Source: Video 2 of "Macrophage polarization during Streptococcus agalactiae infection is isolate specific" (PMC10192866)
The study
The authors expose macrophages derived from the human monocytic cell line THP-1 (differentiated with PMA) to 12 live isolates of Group B Streptococcus (GBS) of different serotypes, from invasive disease or from colonized women. They measure phagocytosis, surface markers, cytotoxicity, metabolism and morphology.

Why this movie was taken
It is one of four real-time recordings (a non-stimulated control and three isolates) made to watch macrophages and bacteria interact. Here the macrophages receive isolate 9427, a colonizing isolate of serotype Ia, ST-144, opsonized in human serum, at 10 bacteria per cell. The identification rests on file number; no label is visible in the frames. Single grey-scale panel; no stain or fluorescent marker is described for this recording. Nikon TE2000-E microscope, 37°C, one image per 30 s for 3 h; no clock or scale bar is visible. The methods give 600x magnification, but the physical scale is not stated.

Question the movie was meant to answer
How do the shape, movement and condition of the macrophages change, if at all, during 3 h with this isolate?

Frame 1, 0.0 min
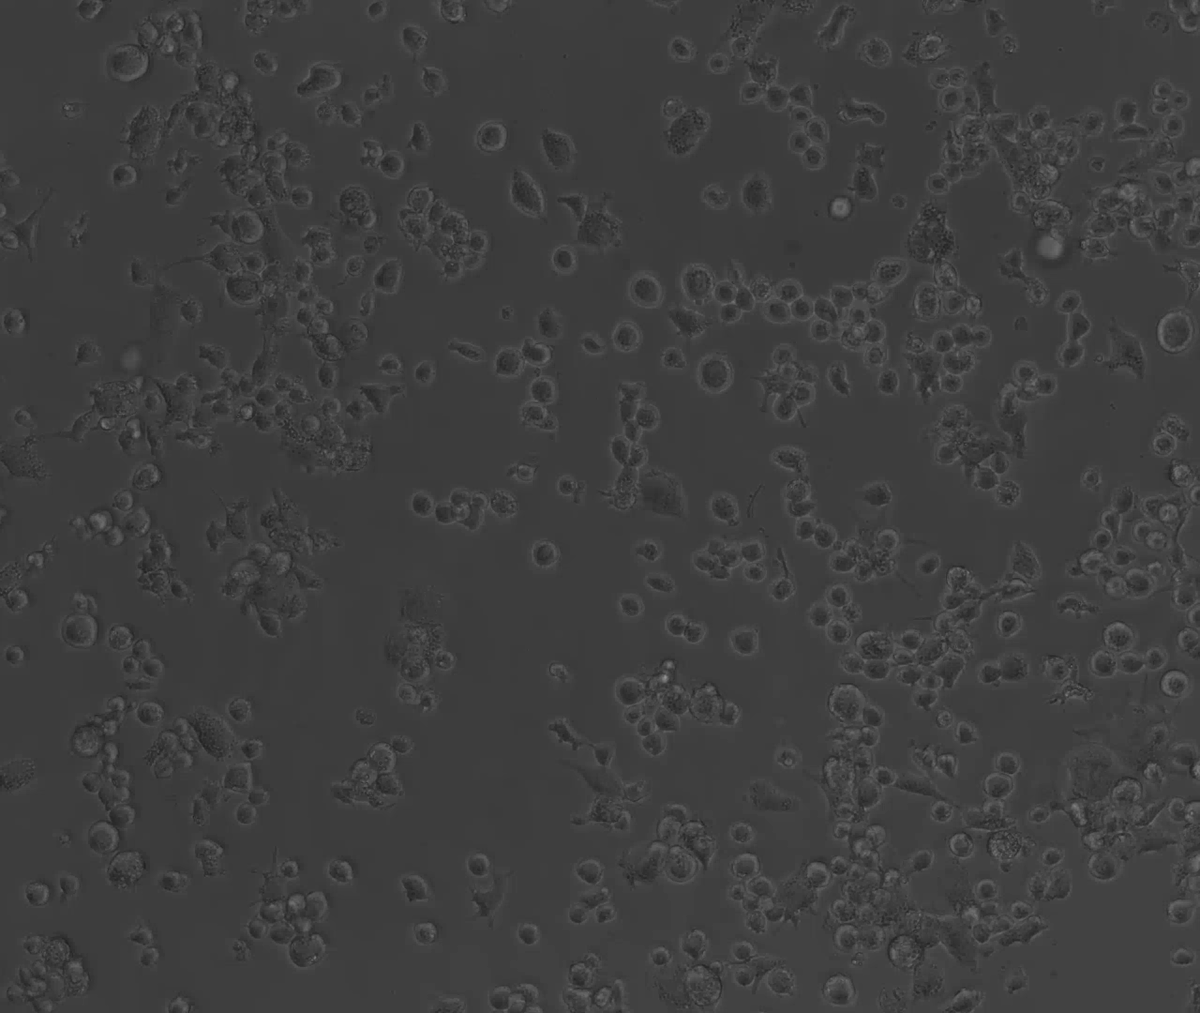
The system is a layer of human macrophages meeting live Group B Streptococcus. PMA pushes THP-1 monocytes to stop dividing, adhere and become phagocytic. Human serum can coat the bacteria with antibody and complement fragments, which Fcγ and complement receptors bind; actin then extends the membrane around the bacterium, and the phagosome fuses with lysosomes. In other work, GBS counters with a sialylated capsule that limits complement deposition and with a pore-forming hemolysin that can injure macrophages. How far this colonizing isolate does so is the open question, read here through cell shape, movement and integrity.

At the start, the macrophages are a mixed population, as PMA-treated THP-1 cultures usually are. Many are compact and round, alone or in chains and clusters, while others have spread, grown polygonal or spindle-shaped, or put out thin processes. Several large cells hold coarse granules, probably vesicles or lysosomes, though ingested material cannot be excluded. Most cell outlines look intact; a few bright, defocused spheres probably sit above the layer as loosely attached or dying cells. Individual cocci cannot be identified at this scale, and the few thread-like structures beside cells could be bacterial chains or cell processes. One frame cannot show motility or uptake, so this serves as the baseline.

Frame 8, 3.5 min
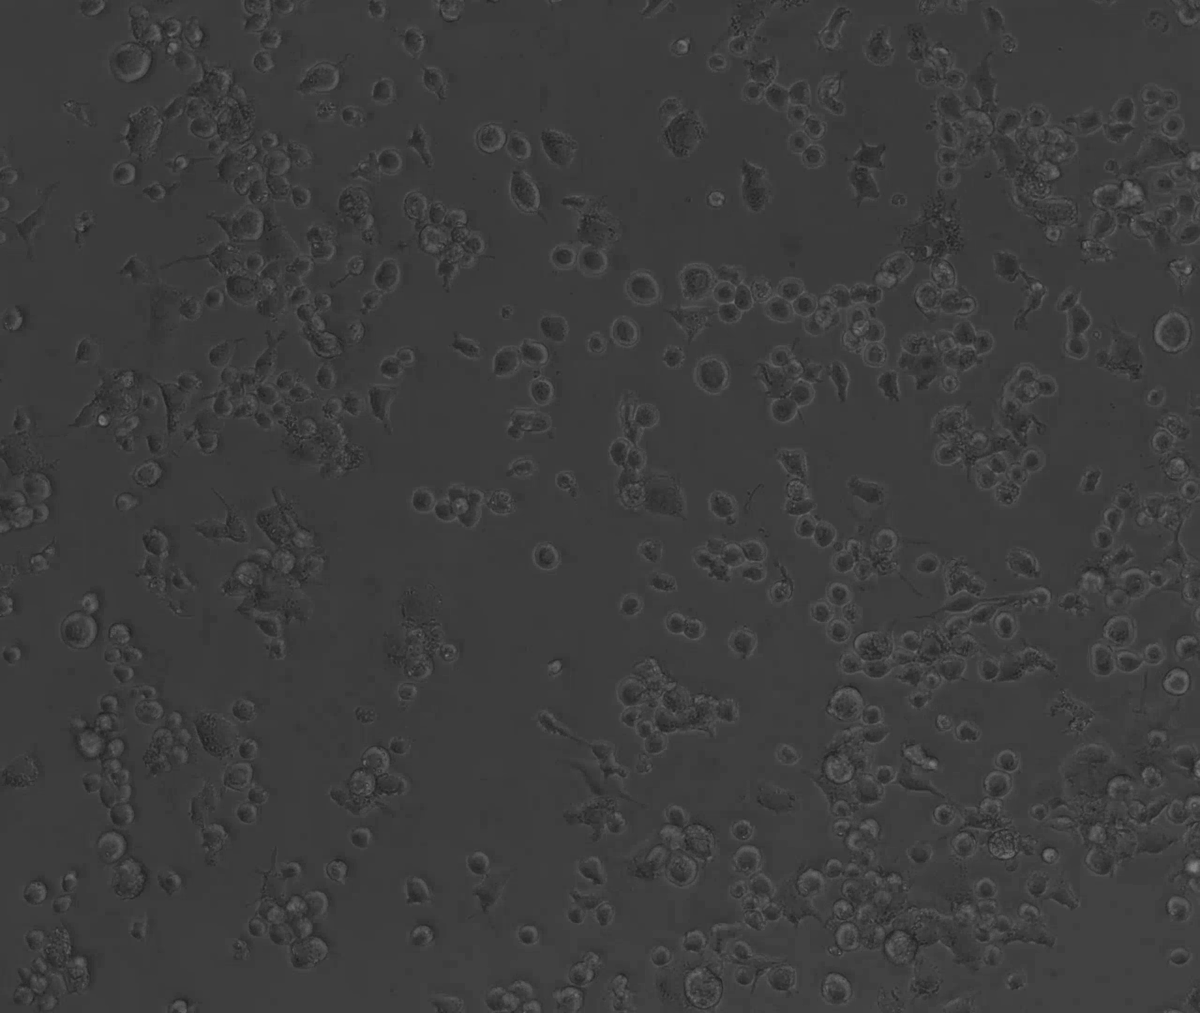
The adherent macrophages are already remodelling their shape, while most of the round cells in chains and clusters hold their places. In the open area beside the upper clusters, one cell turns from a compact elongated body into a star with several pointed corners, and its neighbour becomes narrower and more angular. Further down, a cell in a dense group now stretches out a long process. Changes within minutes fit actin-driven protrusion together with myosin contraction and local release of adhesions, so these cells are alive and probing their surroundings. Whether bacteria provoke this cannot be told here, since PMA-treated cells also ruffle and reshape without them.

The two defocused spheres near the upper clusters leave within the first half minute, so they were probably floating rather than loosely attached. New round cells come into focus beside established ones, probably settling from suspension. The short thread beside the central cells persists, neither engulfed nor clearly longer. No uptake or widespread lysis is evident.

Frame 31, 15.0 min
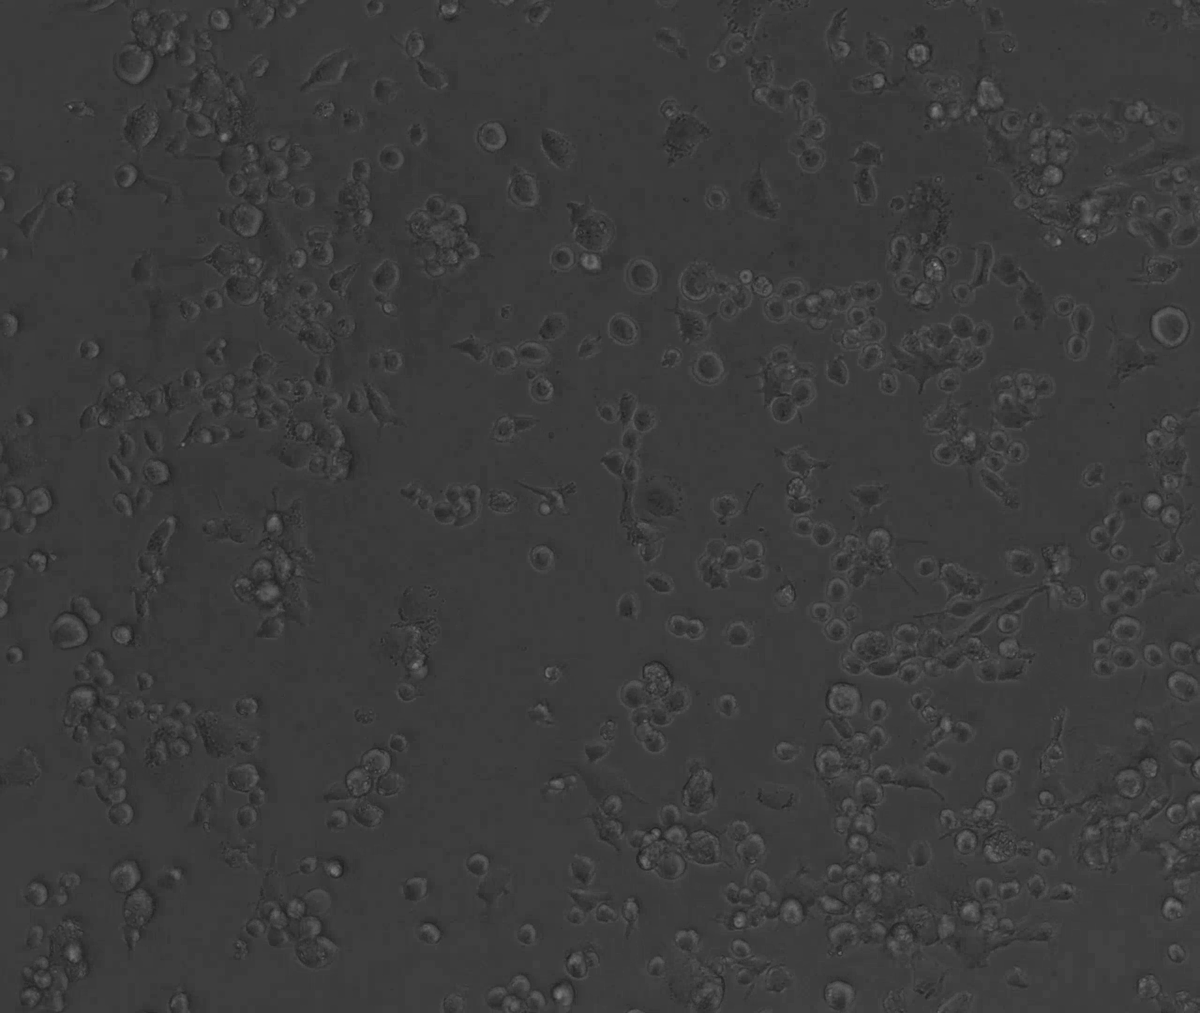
The macrophages keep remodelling in both directions, some elongating while others retract, so the layer is active without yet moving toward one shared shape. In the crowded lower region, a ragged, granular cell gradually narrows into an upright spindle, while a broad, thin neighbour loses its visible spread area between about 7.5 and 11 min and rounder cells occupy the place. The second change could be retraction or cells moving over it. In the central chain, a cell draws out a long process within a few minutes, and the star-shaped cell noted earlier has given up its points, showing that such protrusions are temporary.

A ragged central cluster contracts into a tighter rosette of rounded cells, probably because actomyosin tension and cell-cell contact outweigh adhesion to the dish. Most small round cells barely move. Rounding alone is not death, and I see no spreading lysis. The thread beside the central cells persists without clear growth or uptake. Phagocytosis may be under way, but it remains unresolved at this scale.

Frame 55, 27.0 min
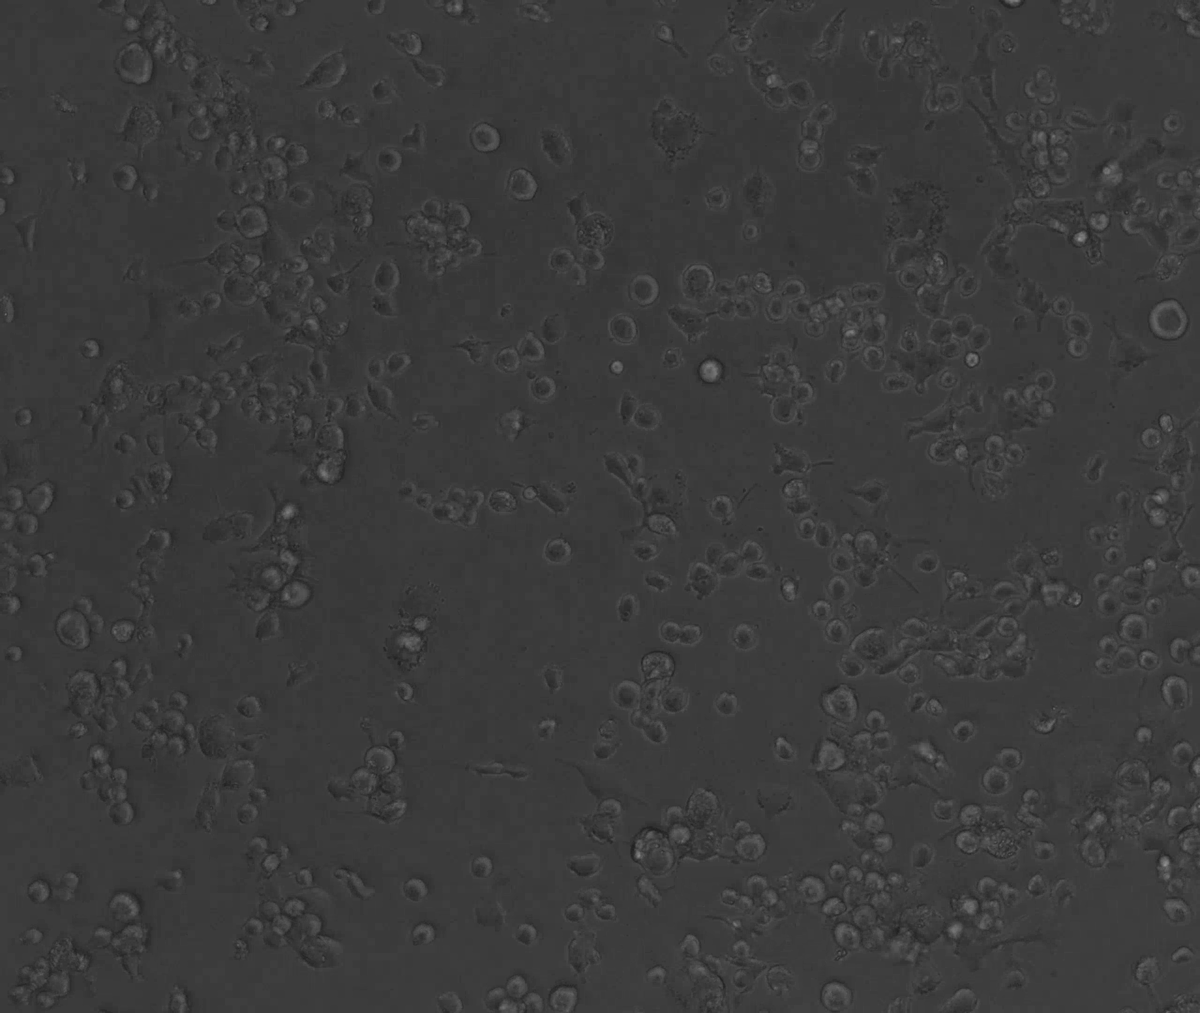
The macrophages keep cycling between stretching and pulling in, and here the clearest change is loss of tension across a group of cells. In the crowded lower region, several spindle-shaped cells strung between a dense group and a small hub of cells shorten from about 19 min; by 27 min the strands are gone and the cells sit compactly in the group. The likely mechanism is release of adhesions at one end, with myosin drawing the cell bodies in. The upright spindle described earlier follows the same path, tilting and shrinking to a compact body. The central chain's long process, by contrast, still appears to reach the granular cell below it, so tension is lost locally and not across the layer.

Other cells extend: in the upper clusters, long processes and an arched cell now span gaps between groups. One isolated round cell turns bright from about 23 min, which suggests it is rising or loosening its hold; death is possible but not shown. The short thread persists. Uptake stays unresolved, and no widespread lysis is visible.

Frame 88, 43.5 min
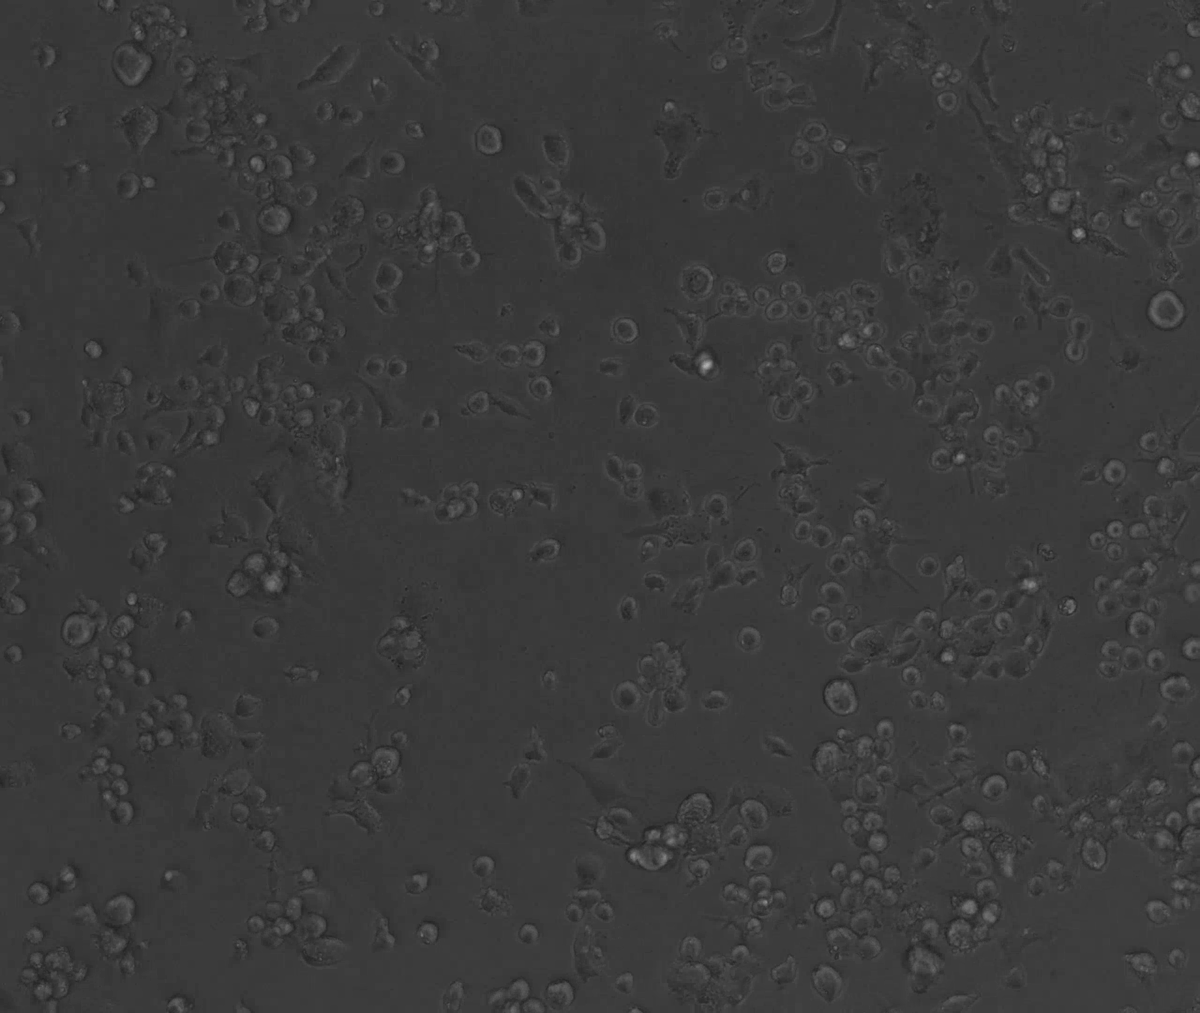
The macrophages are now travelling and joining one another, not just changing shape in place. Above the centre, a round cell lying alone stretches from about 32 min into a long body that reaches a small granular cluster. A second round cell appears to glide into the same cluster from the opposite side by about 41 min. Nearby, a rounded granular cell polarises into a tapered one. This fits actin pushing one front forward while myosin pulls up the rear; chemokines or material released by the cluster may guide the cells, but chance contact would look similar.

In the crowded lower region, slender cells lengthen and shorten within minutes, while two large neighbours become rounder, one of them reversing briefly.

The isolated bright cell has condensed into a smaller, brighter body with a neighbour against it. That makes injury or death more plausible, though detachment could look alike. Widespread lysis is still absent, and bacterial uptake remains unresolved.

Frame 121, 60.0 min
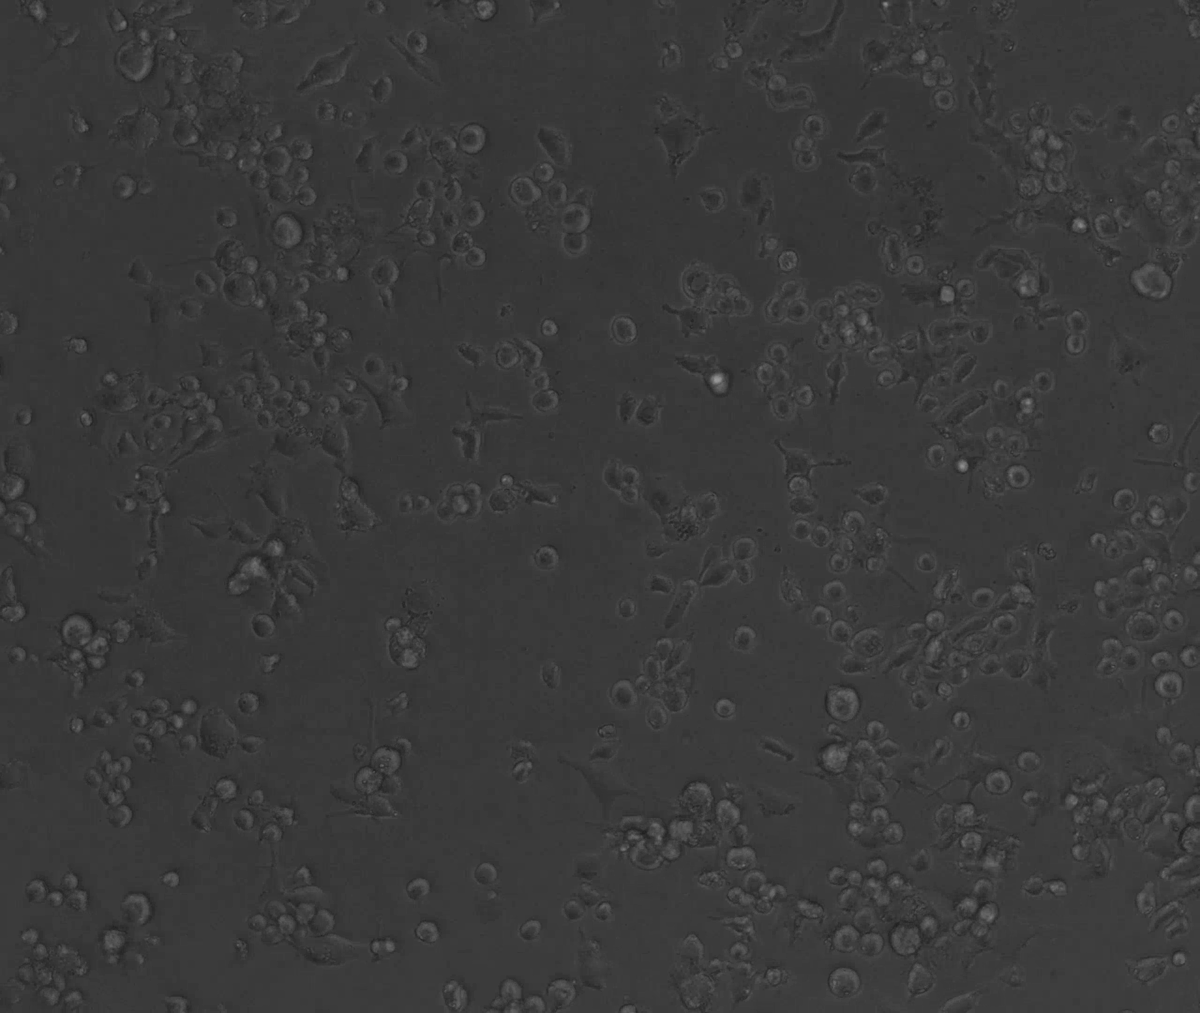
The macrophages now show that their contacts are as changeable as their shapes, and one of them closes on the short thread. The thread, about one cell diameter long and unmoved since the start, shortens from about 47 min as the macrophage beside it elongates against a ragged granular neighbour. By 49 min only a short piece is left near the cell's edge, and by 54 min none can be seen. If the thread is a chain of streptococci, as its shape allows, uptake of part of it is plausible, but breaking up and drifting away would look the same.

In the cluster above the centre, the cell that had stretched in to join it draws back, and by 60 min the members are mostly separate, rounded bodies, probably because cortical tension again exceeded adhesion. On the side facing the left-hand clusters, a ragged granular strand becomes a teardrop-shaped body on a narrow neck at about 52 min, then changes shape again. Right of centre, a star-shaped cell holds long arms that were already out before 43.5 min, so some protrusions persist, presumably anchored by adhesions. The very large, smooth round cell shifts position and turns angular by 60 min.

The bright, condensed cell stays intact beside a tapered neighbour. I see no spreading lysis after an hour.

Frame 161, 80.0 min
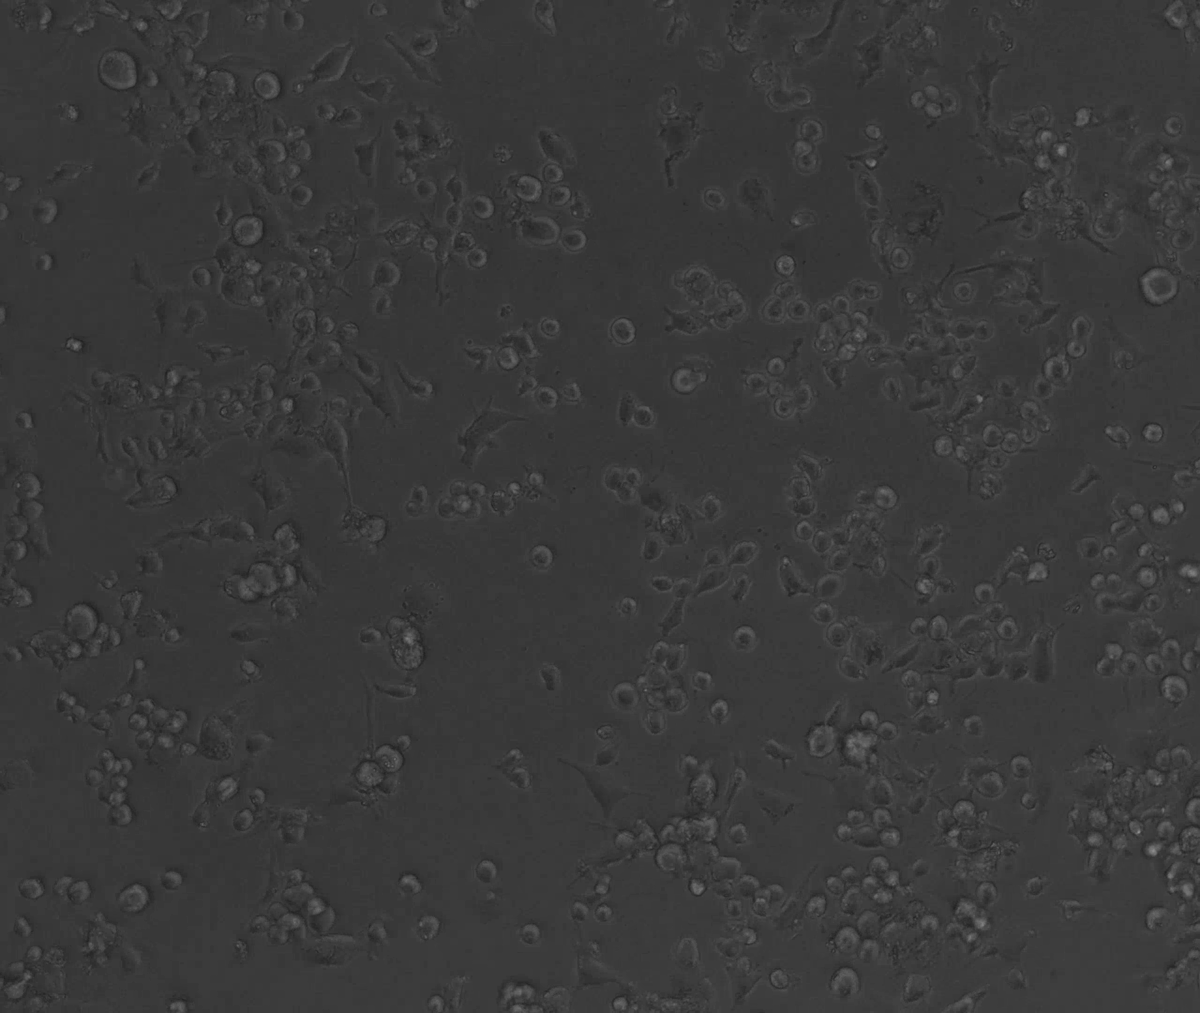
The macrophages keep reversing their shapes, and loosely held cells come together. Right of centre, the star-shaped cell draws in its long arms unevenly from about 66 min and is compact by 80 min, so arms that had lasted for tens of minutes were still temporary. The very large cell that had turned angular is smooth and round again by about 70 min, which suggests its cortex kept working.

The bright, condensed cell tumbles against a small round neighbour from about 62 min. The two overlap repeatedly between 66.5 and 69 min, and from about 70 min a single, larger rounded body is seen there. It brightens and dims several times, as a body rising above and returning toward the focal plane would, jumps back and forth within half a minute, and is dimmer but still uneven by 80 min. Weak attachment explains this well and weakens my reading of injury. Engulfment of one cell by the other, or fusion, is possible, but stacked cells would look the same.

Below, another large cell becomes lumpy from about 63 min, moves toward a bright granular neighbour and lies beside it by 76.5 min, rounder again, probably through cortical contractility with changing adhesion. Spreading lysis remains absent, and bacterial uptake unresolved.

